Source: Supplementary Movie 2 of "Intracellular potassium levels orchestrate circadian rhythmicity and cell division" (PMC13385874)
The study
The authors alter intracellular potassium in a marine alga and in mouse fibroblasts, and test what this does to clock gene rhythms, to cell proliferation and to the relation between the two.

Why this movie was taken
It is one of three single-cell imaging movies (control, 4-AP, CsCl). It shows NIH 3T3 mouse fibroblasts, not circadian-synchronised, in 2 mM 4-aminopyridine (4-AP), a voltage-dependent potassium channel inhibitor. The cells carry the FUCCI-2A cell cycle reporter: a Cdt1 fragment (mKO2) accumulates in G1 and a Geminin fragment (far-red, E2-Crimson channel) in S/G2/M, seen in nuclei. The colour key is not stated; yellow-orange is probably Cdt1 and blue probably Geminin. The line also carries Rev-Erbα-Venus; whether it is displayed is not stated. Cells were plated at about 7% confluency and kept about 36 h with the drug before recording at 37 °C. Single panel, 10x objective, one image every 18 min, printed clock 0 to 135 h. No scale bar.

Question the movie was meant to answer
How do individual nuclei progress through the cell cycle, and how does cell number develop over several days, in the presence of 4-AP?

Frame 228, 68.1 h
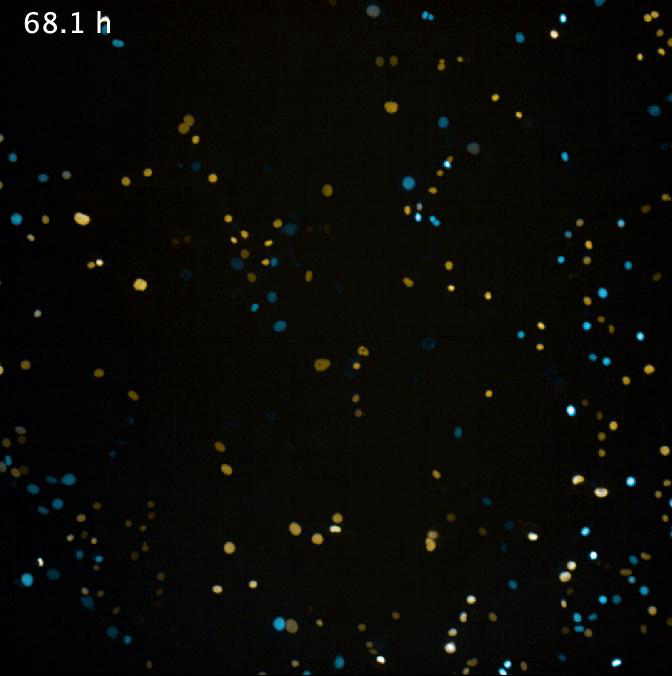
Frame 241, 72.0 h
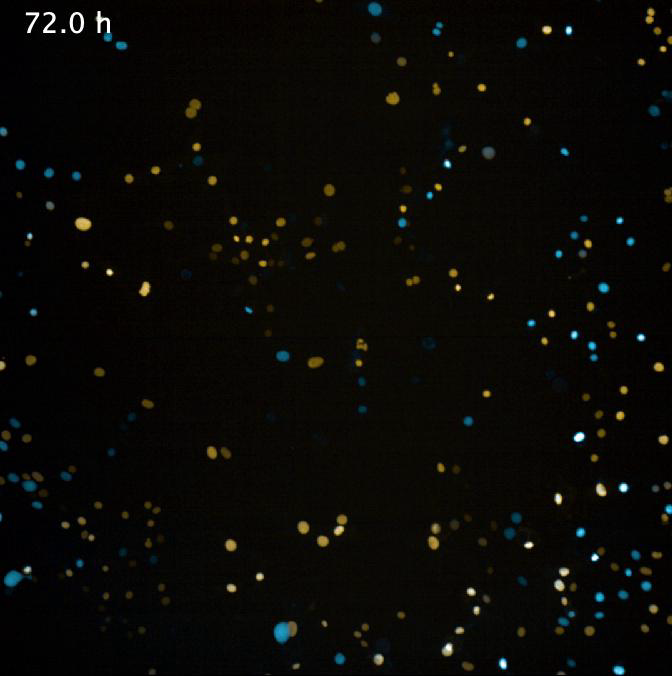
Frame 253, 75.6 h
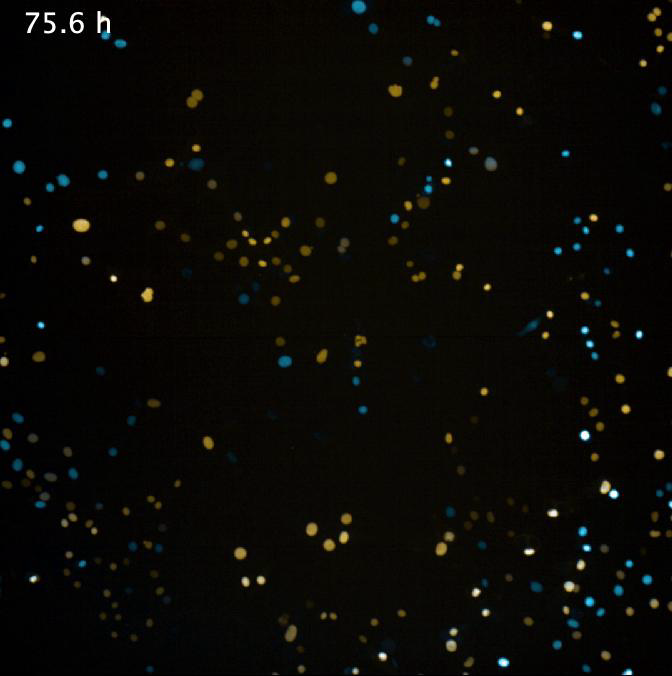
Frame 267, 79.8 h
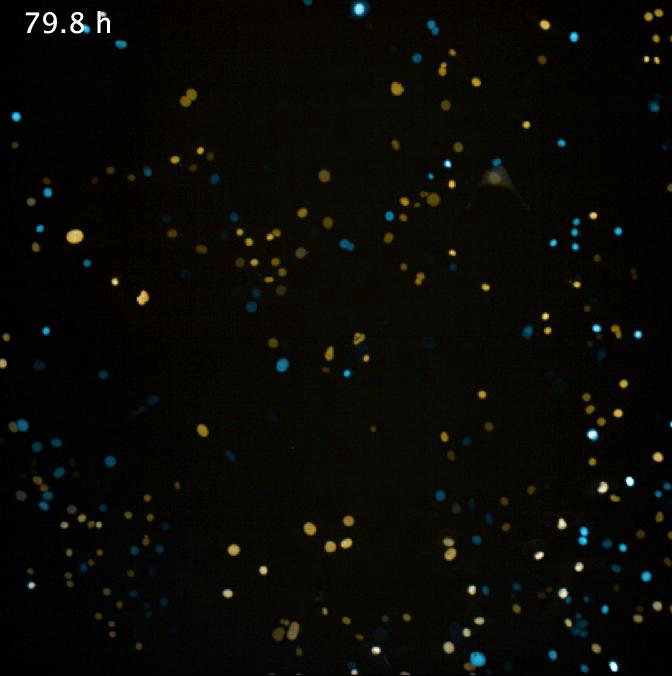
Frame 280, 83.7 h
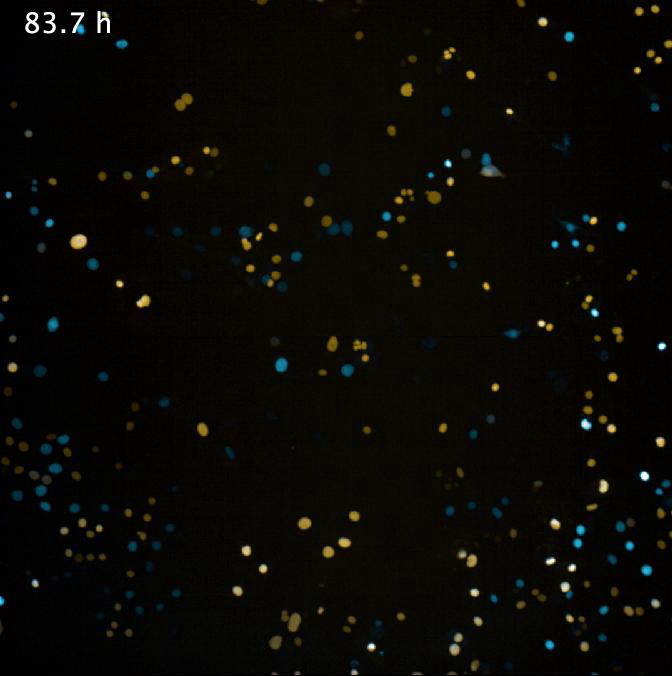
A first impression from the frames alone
Recurrent G2-to-G1 reversal without mitosis, separable from mitosis by its slow Geminin loss. At least four nuclei (about 63-70, 85-88, 90-94 and 98-102 h) lose Geminin over 2 h or more while Cdt1 rises, without broadening or splitting. Neighbouring mitotic cells lose it within about an hour. Slow loss in an intact nucleus fits APC/C-Cdh1 activation in G2, known from DNA-damaged cells. Whether potassium channel block drives it is unknown, because skips were not scored in the control. The cases cluster in the lower and right parts of the field, so shared ancestry or local stress is possible.

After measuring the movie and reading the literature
Some stalled nuclei return to G1 without dividing
In one field of mouse fibroblasts given a potassium-channel blocker, seven nuclei plus one at the image edge lost the pre-division marker over hours and regained the G1 marker without visibly dividing; at least four of them had first been stalled for one to two and a half days, and a few similar cases occur without the drug.

What could not be tested comes first: there is no DNA content, chromatin marker, p21, Cdh1 or damage stain, and only one field per condition. The cause and the molecular mechanism are therefore open.

The event itself is there. In the 4-AP movie, seven nuclei in full view and one at the edge pass from Geminin-high to Cdt1-high as a single compact nucleus. All four of the reader's windows contain one, and two more were found by tracking. In the bottom pair, the right nucleus changes over between frames 207 and 231 while the one touching it stays in S/G2 and later broadens as in mitosis.

The reader's title overstates how the events can be recognised. Six reversals took 1.8-6.0 h against a median of 1.2 h, but 17 of 57 other exits also took about 2 h or more. Cdt1 rising before Geminin is gone works better in 4-AP (2 of 57 others) but is met by 28 of 385 others in control. Recognition needs the images as well.

The history is informative. Four of the seven had been Geminin-high for 29-58 h, against a median of 9 h; one, 1385, had no such long stall. Two are almost certainly sisters. Three of seven later regained Geminin, and one of these broke into several pieces in an apparent multipolar or failed division. This is the order of events in mitotic bypass; doubled DNA content is inferred.

A drug link is suggested, not shown. Control has three cases in 1,559 tracked G1-to-S transitions, 4-AP seven in 340 (Fisher p = 0.0004). CsCl has one clear and one weak case, and its excess depends on the denominator (p = 0.03 or 0.15). Scoring was not blind, not every control candidate was viewed, and sisters are not independent.

The source paper reports longer cycles and more arrest, no bypass, and no change in relative phase timing. Its Methods define division by a Cdt1/Geminin cycle, so a bypass could be counted as a division; whether any was is unknown.

The phenomenon is known. PMC12316910 shows the same slow Geminin loss as G2 collapses to G1 after damage or p53 activation, and PMC7619399 shows bypass with S re-entry under replicative stress. What is left is its occurrence under 4-AP. Deciding experiment: blind rescoring of replicate wells with a chromatin marker, then DNA content, p21 and gamma-H2AX.

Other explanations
1. Brief failed mitosis or slippage between frames: 0.07. Visible mitoses spread and dim the signal for several frames, which these nuclei do not. Faster imaging with a chromatin marker is needed to exclude it.
2. Tracking swap between neighbours: under 0.02 for the nuclei read frame by frame; several swaps were found elsewhere and rejected.
3. Bleaching, focus, display scaling: under 0.02. Cdt1 rises while Geminin falls and neighbours do not change.
4. Spontaneous bypass in this line, with the drug irrelevant: 0.3. For: control cases. Against: about tenfold lower rate per G1-to-S transition, subject to possible undercounting.
5. Shared ancestry: shown for one pair (1117, 1280). Others lie from y 35 to y 627, so one local clone is unlikely; other lineages were not traced.
6. Light or local stress: not tested. The Methods give one exposure setting and control has few cases, but a drug-light interaction is possible.
7. Crowding: unlikely, the 4-AP field is sparser than control.

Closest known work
Nearest: PMC12316910 (opened). RPE1 FUCCI cells with G2 DNA damage or Nutlin-3A go from G2 to a tetraploid G1 state; Geminin loss takes over 4 h against within 30 min in mitosis. Same reporter signature; differs in trigger, cell type and having p53/p21/Cdh1 genetics.
PMC7619399 (opened): cyclin E or aphidicolin gives G2 arrest, Geminin loss without envelope breakdown, then S re-entry. Same sequence; human cells, replicative stress.
PMC12386523 (opened by keyword): 4-AP in MCF-7; its scheme gives G1/S arrest and death, not bypass.
Abstract openings only, not opened: PMC12871375 (p21-driven G2 exit and endocycling), PMC6156224 (withdrawal from the cycle in G2), PMC7564071 (Kv10.1 knock-down lengthens G2/M).
What is left as new: the occurrence of the known signature in 3T3 cells under 4-AP, with a long stall in 4 of 7 and one sister pair. Seven searches found no paper linking 4-AP or caesium to mitotic bypass; closed-access papers were not searched.

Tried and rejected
Slow Geminin loss as sole classifier: fails, 17 of 57 other 4-AP exits take about 2 h or more. Cdt1 overlap as sole classifier: fails in control, 28 of 385 others meet it.
First automated list of 59 cyan-to-yellow events: mostly mitoses where the track followed one daughter.
Rejected as swaps or debris: control 9130; CsCl 1152, 1851, 3044. Not counted as small, dim or ambiguous: CsCl 2958, 2972; 4-AP 605 and edge nucleus 884, which goes very dim.
The automated tracker missed the bottom pair, so it does not find every case, and misses in crowded control are likely too. Fraction of Geminin-positive detections followed for 14 more frames: 0.59 in 4-AP, 0.44 in CsCl; the control value was cut from the output. G1-to-S denominators were checked by eye in 14 random tracks each for 4-AP and control, not for CsCl.
Long-track counts (90, 13, 104) include bright debris such as 1265.
Fig. 4b matching: no unique nucleus. First script printed nothing and was rerun.

